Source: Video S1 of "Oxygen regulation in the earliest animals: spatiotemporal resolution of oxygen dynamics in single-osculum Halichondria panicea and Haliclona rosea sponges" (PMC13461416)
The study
The authors grow small sponge explants, each with a single osculum (outflow opening), on transparent oxygen-sensitive planar optodes. They use luminescence lifetime imaging to map oxygen at the sponge base over days, and compare two demosponge species.

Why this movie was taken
It shows one numbered event from the 70.6 h recording of Haliclona rosea explant ID 2, seen from below. The explant sits in the dark in fully oxygenated, filtered seawater (about 15 °C, salinity 20) with added Rhodomonas salina algae. The black line is the outline of the sponge base on the optode. Colour reports oxygen as % air saturation, from white (fully oxygenated) to black (anoxic); reddish colours lie in between. Single panel, 55 frames. The printed clock is time relative to the start of the event, 00:00 to 00:54, read as hours:minutes (about 1 min per frame, matching the recording rate). No scale bar; the best possible imaging resolution is about 100 µm.

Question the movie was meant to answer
How is oxygen distributed across the sponge base during this event, and does that distribution change over time?

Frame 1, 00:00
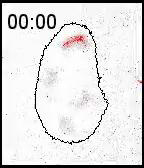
This explant of *Haliclona rosea* is a small pump with a single outlet. In demosponges generally, flagellated choanocytes draw water in through surface pores (ostia), along incurrent canals and through their chambers, then out through excurrent canals to the osculum. That flow brings food and also oxygen, which diffuses only a short way through respiring tissue. Contractile pinacocytes lining the canals and surface can narrow these passages and throttle the flow. The optode reads oxygen where the basal tissue meets the substrate, so each point reports supply by flow and diffusion minus local respiration by sponge cells and any microbes. In the dark, the added algae serve as food and cannot supply oxygen by photosynthesis. The recording tests whether oxygen falls and recovers across the whole base together or region by region.

At the start, most of the base is close to air saturation, which suggests that supply is meeting demand there. One narrow, curved band just inside one end is already depleted, most strongly at its core, while the tissue around it stays oxygenated. Flow there is probably weak or stopped, although locally dense, strongly respiring tissue could do the same. Three faint patches elsewhere may be slight depletion or measurement noise. The canals and osculum are not visible, so pumping itself is inferred.

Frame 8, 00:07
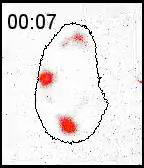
The sponge is now losing oxygen region by region, not all at once. Two separate patches of basal tissue, one near the opposite end and one against the flank, become clearly depleted, though still on the oxygen-rich side of the scale, while most of the base between them stays near air saturation. The end patch begins falling within the first minute. The flank follows a few minutes later, and both then deepen and widen. Meanwhile the original band partly reoxygenates, its thinner arm first. Two of the three faint patches noted earlier were therefore early depletion sites; the third fades.

Opposite changes at the same time argue against a complete pump stop. Local canals probably narrowed, or nearby choanocyte chambers stopped beating, so respiration outran diffusion within minutes, while flow partly resumed at the band. A local burst of respiration is possible but would not by itself explain the band's recovery. The drawn outline stays fixed, so it cannot show whether the tissue contracted.

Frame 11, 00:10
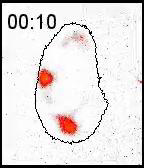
The sponge still has supply and demand out of balance in the same two places, while the original band continues to recover. Both depleted patches develop stronger cores, and their growth is slow and uneven. The end patch extends a lobe toward the flank, and the flank patch fills out against the sponge margin. Most of the tissue between them stays near saturation, so neighbouring tissue is probably still being ventilated and confines each deficit.

Reaching the margin, beside oxygenated seawater, suggests that diffusion from outside cannot keep pace with respiration in the basal tissue there. The lopsided growth hints that a neighbouring canal territory is losing flow, although diffusion into a respiring sink could also reshape the patch.

The band changes little until 00:09, then weakens clearly by 00:10, leaving a patchy remnant. This fits gradual reopening of local flow, with oxygen rising as delivery overtakes respiration. The opposite trends persist, strengthening the case for regional rather than whole-body control.

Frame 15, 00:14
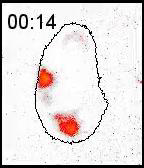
The sponge has nearly restored oxygen at the original band, while its flank deficit stops deepening and its end deficit keeps spreading. The band's remaining depletion weakens through 00:12, leaving only a faint arc by 00:13 that barely changes by 00:14. Local flow there has probably resumed, with the arc marking tissue still slightly undersupplied.

The flank patch deepens until 00:12 and then holds, enlarging only slightly. Respiration there is probably now nearly balanced by oxygen diffusing in from neighbouring ventilated tissue; such a plateau does not require pumping to have resumed. The end patch's core also holds, but its area grows by about a third from 00:10, toward the flank and away from it, so more tissue there is still losing supply. By 00:14 a less depleted gap begins to show between its core and the lobe toward the flank. Neither core comes near the anoxic end of the scale.

Between these patches, basal tissue shows a faint deficit that strengthens slightly. This may be another canal territory losing flow, or a drawdown by its depleted neighbours; it is too weak to tell.

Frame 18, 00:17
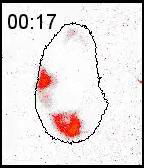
The sponge is redistributing its oxygen deficits, so the flank's plateau was brief. The flank patch's most depleted core partly reoxygenates, and its edge toward the original band retreats. Meanwhile the faint deficit beside it, on the side toward the end patch, deepens from 00:16 until the two nearly join. Oxygen falling there as the flank core recovers makes simple drawdown by that patch less likely. A neighbouring canal territory has probably lost flow while part of the flank regains some.

The end patch keeps spreading, and its lobe toward the flank deepens and broadens. The gap between lobe and core becomes a distinct, less depleted pocket at 00:15 and persists to 00:17, with only a weaker deficit on its central side. A canal may still be delivering some oxygen there.

At the original band, the remaining arc fades along one arm, so flow there is probably mostly restored. A faint spot nearer the margin, on the flank side, lies beside the tissue that was first depleted rather than within it, and is still too weak to interpret.

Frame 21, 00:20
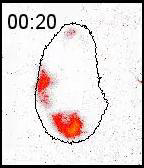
The sponge is still losing oxygen locally in some canal territories while others hold or recover. Beside the flank patch, the tissue on the side toward the end patch keeps losing oxygen, and by 00:20 the two deficits form one continuous strip along the margin. The flank's older part does not deepen with it, which supports undersupply probably spreading to an adjoining territory.

The end patch's strongest core enlarges and its far edge advances away from the flank, so respiration there still outpaces supply. Its better-oxygenated pocket persists as a notch facing the central tissue, little changed since 00:17. Local flow, or diffusion from ventilated tissue, could maintain this notch.

At the original band, the last arm clears almost completely, so recovery there holds. The spot nearer the margin and the flank darkens slightly and steadily. It lies in tissue that had stayed near saturation while the band was depleted, so a neighbouring territory is probably starting to lose supply, although the change is still weak.

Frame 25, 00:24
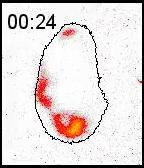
The sponge's flank deficit is now shifting along the margin, with one tissue territory losing oxygen as its neighbour regains it. The newer part, toward the end patch, deepens steeply from 00:21 to 00:22 and soon matches the older part, which shrinks back from its inner edge and from the side facing the original band. By 00:24 only a faint bridge separates the strip from the end patch. I described this as undersupply spreading; it now looks more like a handover, probably canals or chambers closing and reopening in sequence, though the canals are not visible.

The end patch's core keeps deepening and enlarging through 00:23. Its pocket loses a little more oxygen until 00:22, then clears sharply by 00:24 behind a thin depleted rim. Oxygen rising so close to a strongly respiring core favours local delivery over diffusion alone.

Beside the original band, the small spot strengthens every minute into a compact depleted patch, while the band's own tissue stays near saturation. The same handover is therefore probably happening here: supply fails in the neighbouring territory, on the flank side, after the first has recovered.

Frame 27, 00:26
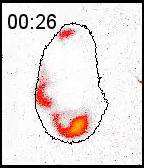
The sponge is moving its oxygen deficits along the margin, recovering behind them while supply fails ahead. The flank's older part keeps reoxygenating from the side facing the original band, leaving a depleted hook toward the end patch. The end patch now shows the same handover: its arm nearest the flank thins and weakens, its pocket clears and widens toward the central tissue, and its strong core shifts away from the flank. Beside the original band, the new patch deepens and extends to the margin on the flank side, so local supply is still falling there.

All three deficits are therefore advancing in the same sense around the base, anticlockwise in this view from below, like arms of one turning pattern. Closure and reopening probably pass between neighbouring canal territories, perhaps as a slow wave. Contractions spread across the body as waves in other demosponges (PMC1502136, PMC11883242), though no contraction is visible here. Oxygen diffusing passively into the deficits would shrink them but would not by itself move them. The centre stays near saturation, so its supply still meets demand.

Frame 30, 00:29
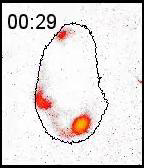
The sponge is restoring oxygen behind its moving deficits faster than it loses it ahead, so the depleted area shrinks into three compact patches. At the end patch, the curved arm weakens abruptly from 00:27 to 00:28 and leaves a faint trace by 00:29, while the oval core reaches its deepest depletion so far at 00:28 and edges further from the flank. The arm had persisted beside oxygenated tissue for many minutes, so its rapid recovery suggests that local flow resumed rather than that diffusion slowly caught up.

The flank's older part is now nearly reoxygenated, leaving a deficit on the side toward the end patch whose leading edge barely advances. Beside the original band, the newer patch recovers along its inner arm as its core settles against the margin on the flank side.

My earlier picture of deficits travelling needs qualifying: over these minutes, much of the shift comes from recovery at the trailing side. Canal territories are probably reopening in sequence, with closure ahead slowing.

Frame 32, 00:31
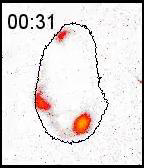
The sponge is keeping its three undersupplied territories while the tissue behind them finishes reoxygenating. At the end patch, the remains of the curved arm fade further each minute, leaving an isolated oval whose edge facing the flank retreats. This strengthens the case that flow has resumed where the arm was. The oval's core also looks slightly less depleted by 00:31, after many minutes of worsening. Supply may be starting to catch up with respiration there, but the difference is small.

The flank deficit recovers on its inner side and along the side facing the original band, yet its core deepens slightly and its leading edge creeps toward the end patch. Canals or chambers there are probably still shutting down locally, so closure ahead has slowed but not stopped. The newer patch beside the original band barely changes, stretching slightly along the margin toward the flank, which suggests that supply and respiration are nearly balanced there.

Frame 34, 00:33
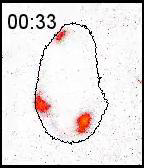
The sponge is now reoxygenating its end patch from the core outward as well as along its edges. The core weakens at each minute from 00:31 to 00:33, and the oval narrows mainly on the side facing the flank. This confirms the improvement I could only suggest at 00:31: supply now exceeds respiration there. Flow is probably returning, since this core had deepened for many minutes beside well-oxygenated tissue. Diffusion helps too as the patch shrinks, and a fall in local respiration cannot be excluded.

Beside the original band, the newer patch also recovers along its inner edge, leaving a narrower deficit pressed against the margin, so the near balance I described there has tipped toward recovery. The flank patch lags behind: its side facing the original band retreats slightly while its opposite edge creeps toward the end patch, with little change in its core. The three territories are therefore recovering on separate schedules, which again points to local control of flow rather than one whole-body restart.

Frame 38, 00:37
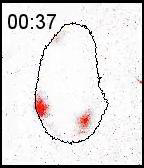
The sponge is now resupplying two of its three depleted territories, and the third is beginning to follow. Beside the original band, the patch weakens slightly to 00:34, fades sharply by 00:35, and is only a faint trace against the margin at 00:37. It had sat beside oxygenated seawater for many minutes without clearing, so this sudden recovery probably marks local flow resuming, with diffusion helping to erase the small remainder. A drop in local respiration would look similar.

The end patch's core pauses from 00:33 to 00:34 and then weakens each minute while its edges draw in, which fits delivery again exceeding respiration.

The flank lags. Its inner side reoxygenates, but through 00:36 its core stays strong and shifts slightly along the margin toward the end patch; by 00:37 it looks a little smaller. Closure there had probably not fully ended while the other territories were reopening. No new deficit appears elsewhere, so the event now looks mostly like recovery.

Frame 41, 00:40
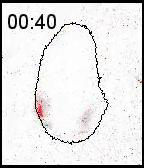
The sponge is now resupplying all three depleted territories, so the flank has joined the recovery. Its patch weakens and shrinks each minute, mostly from the inner side, leaving by 00:40 a narrow, still depleted sliver against the margin. Oxygen returning first from the ventilated centre, and last beside open seawater, suggests that delivery through the sponge's own canals, rather than diffusion from outside, drives the rise, although lower respiration could contribute. A separate faint spot appears along the margin ahead of the sliver, toward the end patch, at 00:39 to 00:40. It may be another territory starting to lose supply, but it is still weak.

The end patch's core fades abruptly from 00:37 to 00:38, then more slowly to a diffuse trace. Supply probably increased sharply there, with flow and diffusion then clearing the remainder. Beside the original band, the last deficit disappears by 00:38 and does not return. The territories still finish at different times, which fits staggered local reopening.

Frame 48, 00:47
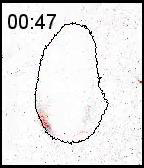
The sponge is still passing its flank deficit along the margin, into the faint spot that appeared ahead of the sliver. The sliver's core weakens and draws back from the side facing the original band, while the spot, toward the end patch, deepens through 00:42 to 00:44. By 00:45 the two form one strip, and by 00:47 its darkest part lies at that leading end, although the strip as a whole is less depleted than the earlier core. New tissue losing oxygen as its neighbour recovers again suggests local closure and reopening in sequence. Spreading by diffusion is less likely to have made this separate second minimum.

The end patch fades to a barely visible trace by 00:44 and then changes little, so supply there nearly meets respiration again. The original band's territory and the centre stay near saturation, confining the remaining undersupply almost entirely to this one marginal territory.

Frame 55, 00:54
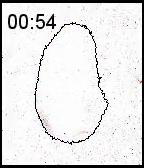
The sponge is now resupplying its last depleted territory, and the base returns to near saturation almost everywhere. The flank strip weakens steadily from 00:48 to 00:52, then more slowly to a barely visible trace against the margin by 00:54. No new minimum appears ahead of it, so the handover I described at 00:47 has apparently stopped, at least by the end of this recording. Flow has probably resumed through the territory, with diffusion helping to clear the shrinking remainder; a fall in local respiration would look similar.

The faint arc near the end patch hardly changes while everything around it recovers, and part of it coincides with a faint line already present at 00:00, so it is more likely a fixed offset in the reading than continuing undersupply. The original band stays oxygenated.

Across the event, oxygen fell and recovered territory by territory while the centre stayed near saturation, and almost no tissue clearly lost oxygen, recovered and lost it again. That pattern favours local, shifting control of flow over a whole-body pumping stop, although the canals and chambers responsible were never seen.

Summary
This *Haliclona rosea* explant supplies its basal tissue with oxygen by flow and diffusion while its cells continually respire. In demosponges generally, choanocytes drive the flow and contractile pinacocytes can narrow the canals. Here, oxygen reports the resulting local balance; pumping itself was not seen.

At 00:00 one band near an end was already depleted. By 00:07 patches at the opposite end and the flank had lost oxygen while the band recovered. The flank stopped deepening by about 00:12, but the end patch kept spreading until about 00:22. From about 00:17 to 00:26 tissue ahead of the deficits lost oxygen as tissue behind regained it, and a new patch formed beside the original band, in tissue the band had not occupied. All three deficits shifted anticlockwise in this view from below. Recovery then dominated: the patch beside the original band cleared by 00:38, the end patch had nearly cleared by 00:44, and the flank, after one more shift along the margin, was almost clear by 00:54. Canals or chamber groups probably closed and reopened locally, in sequence around the base.

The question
Oxygen is unevenly distributed, and the distribution changes strongly. The movie answers both parts clearly for this event. Depletion is confined to a few patches, mostly toward the margin; it touches about a third of the base over the event but only about a fifth at any moment, while the central base stays near air saturation. One band is depleted at 00:00, two large patches dominate at 00:17, three shifted deficits are present at 00:26, two compact patches and a trace remain at 00:37, and the base is nearly uniform at 00:54. The depletion is partial: even the deepest core, at 00:28, stays on the oxygen-rich side of the scale, whereas the same explant approaches anoxia across much of its base in Video S2. The cause is answered only partly, because flow and contraction are invisible. One event in one explant also cannot show how typical this is.

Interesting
1. All three deficits shift in the same sense around the base, by roughly 40 to 50 degrees; the flank deficit travels about 40% of the body length between 00:14 and 00:47. The authors' caption calls this a regular rotating spiral wave; the movie shows the shared rotation but not a full turn. It could be a slow contraction or signalling wave, or neighbouring territories failing in sequence. The direction is clear, but its cause is uncertain. Imaging canal diameters and tracer flow alongside oxygen, in repeated events, would test it.

2. The centre is spared throughout this event, yet in Videos S2 and S3 the same explant's centre loses oxygen. Its tissue therefore respires and is not permanently protected, so the sparing probably reflects where flow continued this time. Why it continued there is a guess. Mapping the canals and osculum onto the oxygen images, across events of both kinds, would help.

3. Almost no tissue clearly lost oxygen, recovered and lost it again within the 54 minutes, even where a second patch formed right beside the first. Recovered tissue may therefore be briefly refractory to another closure, as a rotating wave in an excitable tissue would require. Moving respiring cells or an animal living inside could look similar, and the recording may be too short for a second pass. Confidence is moderate for the pattern and low for the cause. Repeated local stimulation and checks for infauna would separate these.

